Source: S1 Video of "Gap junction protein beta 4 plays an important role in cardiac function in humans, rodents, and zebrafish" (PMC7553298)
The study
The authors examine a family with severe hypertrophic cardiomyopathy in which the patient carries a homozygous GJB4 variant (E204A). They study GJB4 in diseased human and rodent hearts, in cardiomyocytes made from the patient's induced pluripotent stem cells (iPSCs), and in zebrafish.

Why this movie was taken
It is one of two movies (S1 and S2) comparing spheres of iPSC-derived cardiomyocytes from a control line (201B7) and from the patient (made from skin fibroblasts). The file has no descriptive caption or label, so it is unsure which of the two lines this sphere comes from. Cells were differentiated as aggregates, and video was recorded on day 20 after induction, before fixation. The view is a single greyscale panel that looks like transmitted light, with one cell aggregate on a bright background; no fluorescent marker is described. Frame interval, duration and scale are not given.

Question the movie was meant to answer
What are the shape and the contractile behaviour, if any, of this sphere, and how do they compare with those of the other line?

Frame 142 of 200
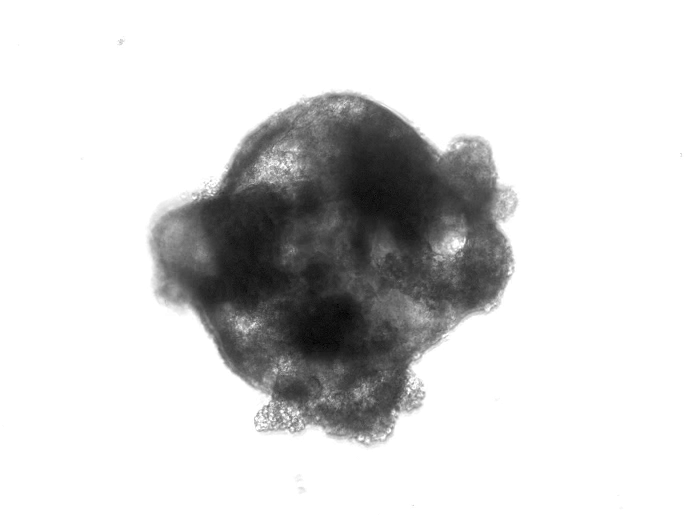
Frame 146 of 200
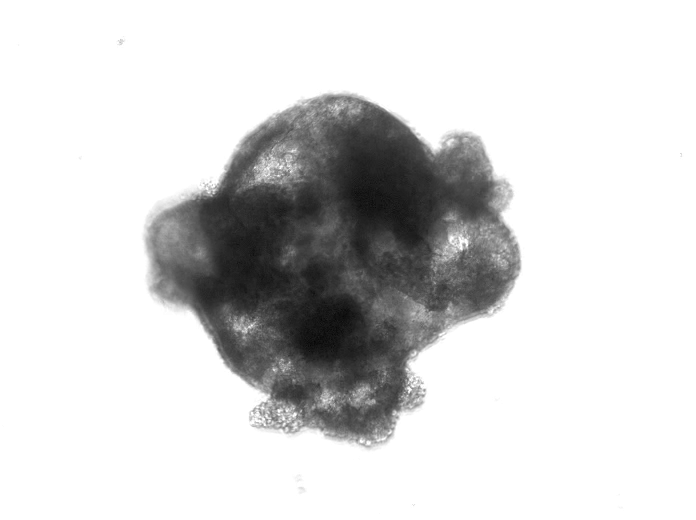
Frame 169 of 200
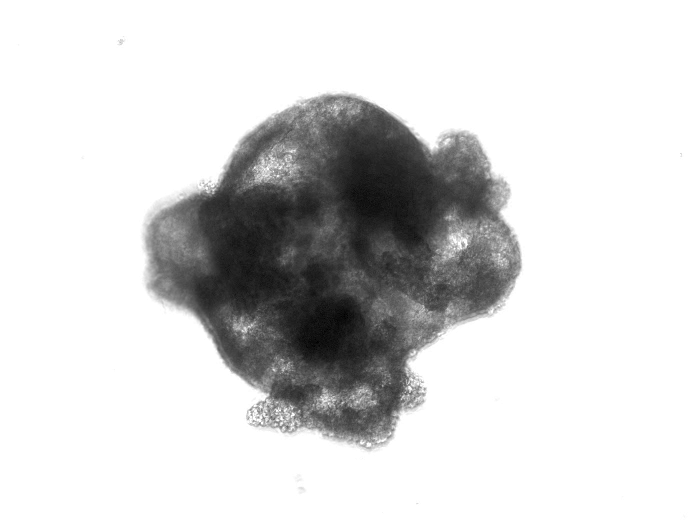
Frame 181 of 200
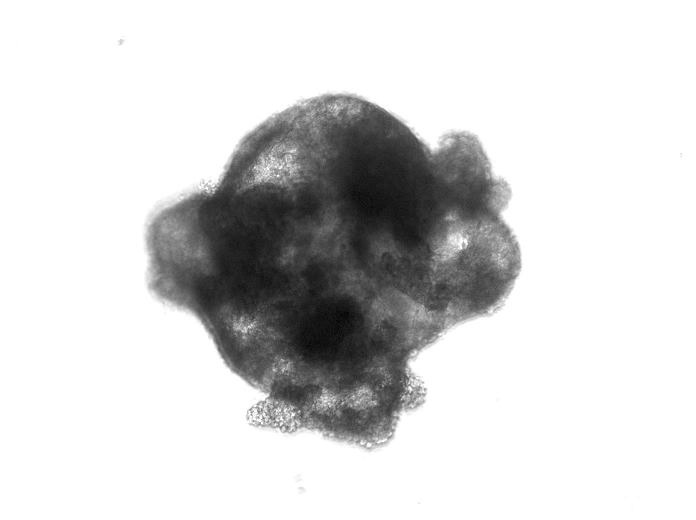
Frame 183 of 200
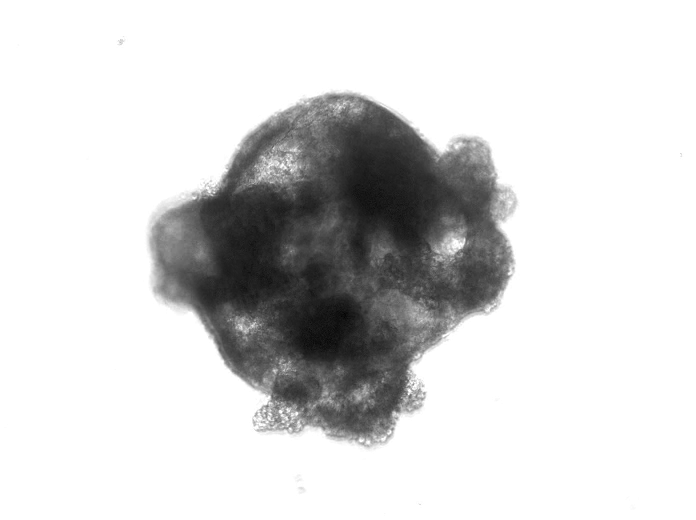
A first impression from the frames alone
One beat arrives nearly a quarter early, and the old rhythm is replaced rather than interrupted. Seen: full beats start at about frames 29, 84, 139 and 181, giving intervals of 55, 55 and 42 frames. No beat follows near frame 194, where the 55-frame rhythm would have placed one. The resting outline looks unchanged just before the early beat. Established: pacemaker tissue can fire early through faster diastolic depolarisation or spontaneous calcium release, and a premature beat can reset the dominant site. Inference: two almost identical intervals followed by a jump suggest a discrete change (reset, switch of site, or a change in the recording) more than smooth jitter. Four beats cannot decide. Frames dropped during the still rest would give the same result.

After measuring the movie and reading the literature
One heart-cell ball beat came truly early
A ball of lab-grown human heart cells beat twice at an even pace and then once about a quarter early, and drifting specks of debris make a gap in the video very unlikely, although one early beat in a clip of four cannot show why it happened or whether the pace had changed for good.

The cause of this event, the cell line and the later rhythm cannot be tested from this clip. What can be tested is whether the early beat is real.

A self-beating ball of iPSC-derived heart cells contracts four times. Two intervals are almost equal, 54.83 and 54.75 frames; the third is 42.37, or 22.7% shorter. So 1 of 3 intervals is short, as the first reader saw.

The reader's main worry was frames lost during the motionless rest. The movie holds its own clock: debris drifting past the sphere. The best-tracked speck makes no forward jump at any of 16 possible cut positions (-1.95 to +0.42 frames). When 12 frames are deleted on purpose at 12 positions, the same test recovers 9.2-12.4. The clock is not perfect. It reads the second interval as 11% shorter than the equally long first, and the third as 35-38 frames, so the debris slows; the second speck is only weak support and a third was unusable. Still, a hidden 12-frame gap would need the debris to slow sharply at just that moment. Contraction width is nearly the same in all four beats (5.33-5.51 frames), so the frame rate did not change by a quarter.

The early beat was otherwise ordinary, with the same amplitude and the same resting area beforehand. The right side moved first and the bottom last in 4 of 4 beats. Artificially delaying half of the map by half a frame clearly lowers the match, and nothing like that is seen. This argues against a distant new pacemaker site. It does not exclude a nearby one, because motion is mechanically coupled and is not electrical activation.

'Replaced rather than interrupted' is half supported. No beat near frame 194 means an independent 55-frame clock did not keep driving the tissue. But a spontaneously firing tissue restarts after each beat (established), and the file ends 18 frames after the early one. Brief 1-2-frame displacements near the end are probably compression. A discrete switch is an inference from three intervals.

The other sphere, S2, has 0 early beats in 8 intervals (mean 21.1 frames, CV 1.7%). Neither movie is labelled and no frame rate is given for them. The paper says only that beating did not differ; Fig 5 shows staining. With one sphere each, nothing follows about GJB4.

The nearest paper measures baseline interval variability in hiPSC embryoid bodies, mean CV 3%. Others filter out ectopic intervals or show resetting by late stimuli. What is new is only this instance: a real but ordinary event of low interest.

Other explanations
1) Dropped or spliced frames. For: debris clock is imperfect (reads interval 2 as 11% shorter than interval 1, and B is weak); no original timestamps. Against: speck A shows no forward jump at 16 cut positions, with a control recovering 9-12 of 12 deleted frames. A gap would need the debris to slow sharply at the same moment. Likelihood 0.05.

2) Frame-rate change. Against: half-width 5.51 vs 5.33-5.39 frames; debris speed per frame not raised. Likelihood 0.01.

3) Switch of pacemaker site. For: abrupt interval change; translocations are described in stem-cell cardiomyocyte sheets (PMC8920264). Against: right-first, bottom-last order in 4 of 4 beats, regional lags in the early beat within about 0.1 frame of the other beats, control shows sensitivity to a 0.5-frame shift. Motion is mechanically coupled and is not activation, so a nearby site is not excluded. Likelihood 0.2.

4) Lasting change of rate ('replaced'). For: no beat near 194. Against: any whole-tissue beat restarts the cycle, so this absence is expected either way. Next beat would be due near 224 or 237; the file ends at 200. Cannot be tested.

5) Bump or stage movement triggering the beat. Against: fixed specks do not move. Likelihood 0.03.

6) Local precursor before the early beat. For: the largest pre-beat tile change is before beat 4, 1.79 vs 1.49, 1.05, 1.15 grey levels. Against: only slightly above beat 1, and at a different place each time. Not supported.

7) GJB4-E204A effect. Not testable: line unlabelled, 1 sphere recording per line.

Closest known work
Nearest: PMC6773847 (opened): baseline beat-rate variability of spontaneously beating hiPSC embryoid bodies, mean CV 0.030 (SEM 0.003, n=19). Same: self-beating human iPSC aggregates with varying intervals. Differs: long electrical recordings; ours is 14% from 3 intervals. What is left as new: only this instance, a single 23% early beat with unchanged amplitude and order of motion in an S1 sphere.

PMC6403385 (opened): interval series of 900-3000 beats from hiPSC-cardiomyocyte aggregates; ectopic beats and intervals outside an envelope are filtered out, so such outliers are anticipated. Differs: MEA, plated.

PMC12900431 (opened): hiPSC-cardiomyocyte spheroids; a late light stimulus shortens the cycle and the rhythm continues from the shifted phase. Differs: evoked, not spontaneous; published after the source paper.

PMC8920264 (opened): pacemaker translocations in 2D stem-cell cardiomyocyte cultures. Differs: electrodes, hESC monolayers; our motion maps show no shift.

PMC10295168 (opened): JPH2 HCM iPSC cardiomyocytes are more arrhythmic than isogenic controls. Differs: other gene, mainly single-cell recordings.

PMC10428620 (opened): method for spheroid rhythm assessment.

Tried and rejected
- A frame-difference threshold for S2 onsets gave false extra events; replaced by principal-component half-rise.
- The merged lower-right debris pair was rejected as a clock: -5.7 frames with no deletion, and 5.8 instead of 12 with one.
- Speck B is kept only as weak support: in its rest window real steps reach +2.6 frames, and deletions of 8 are recovered as 6.7-13.3.
- Local precursor before the early beat: largest tile change of four but at a different site each time; not counted.
- Jitter at frames 191-200 as an aborted beat: lasts 1-2 frames and coincides with loss of sharpness; probably compression.

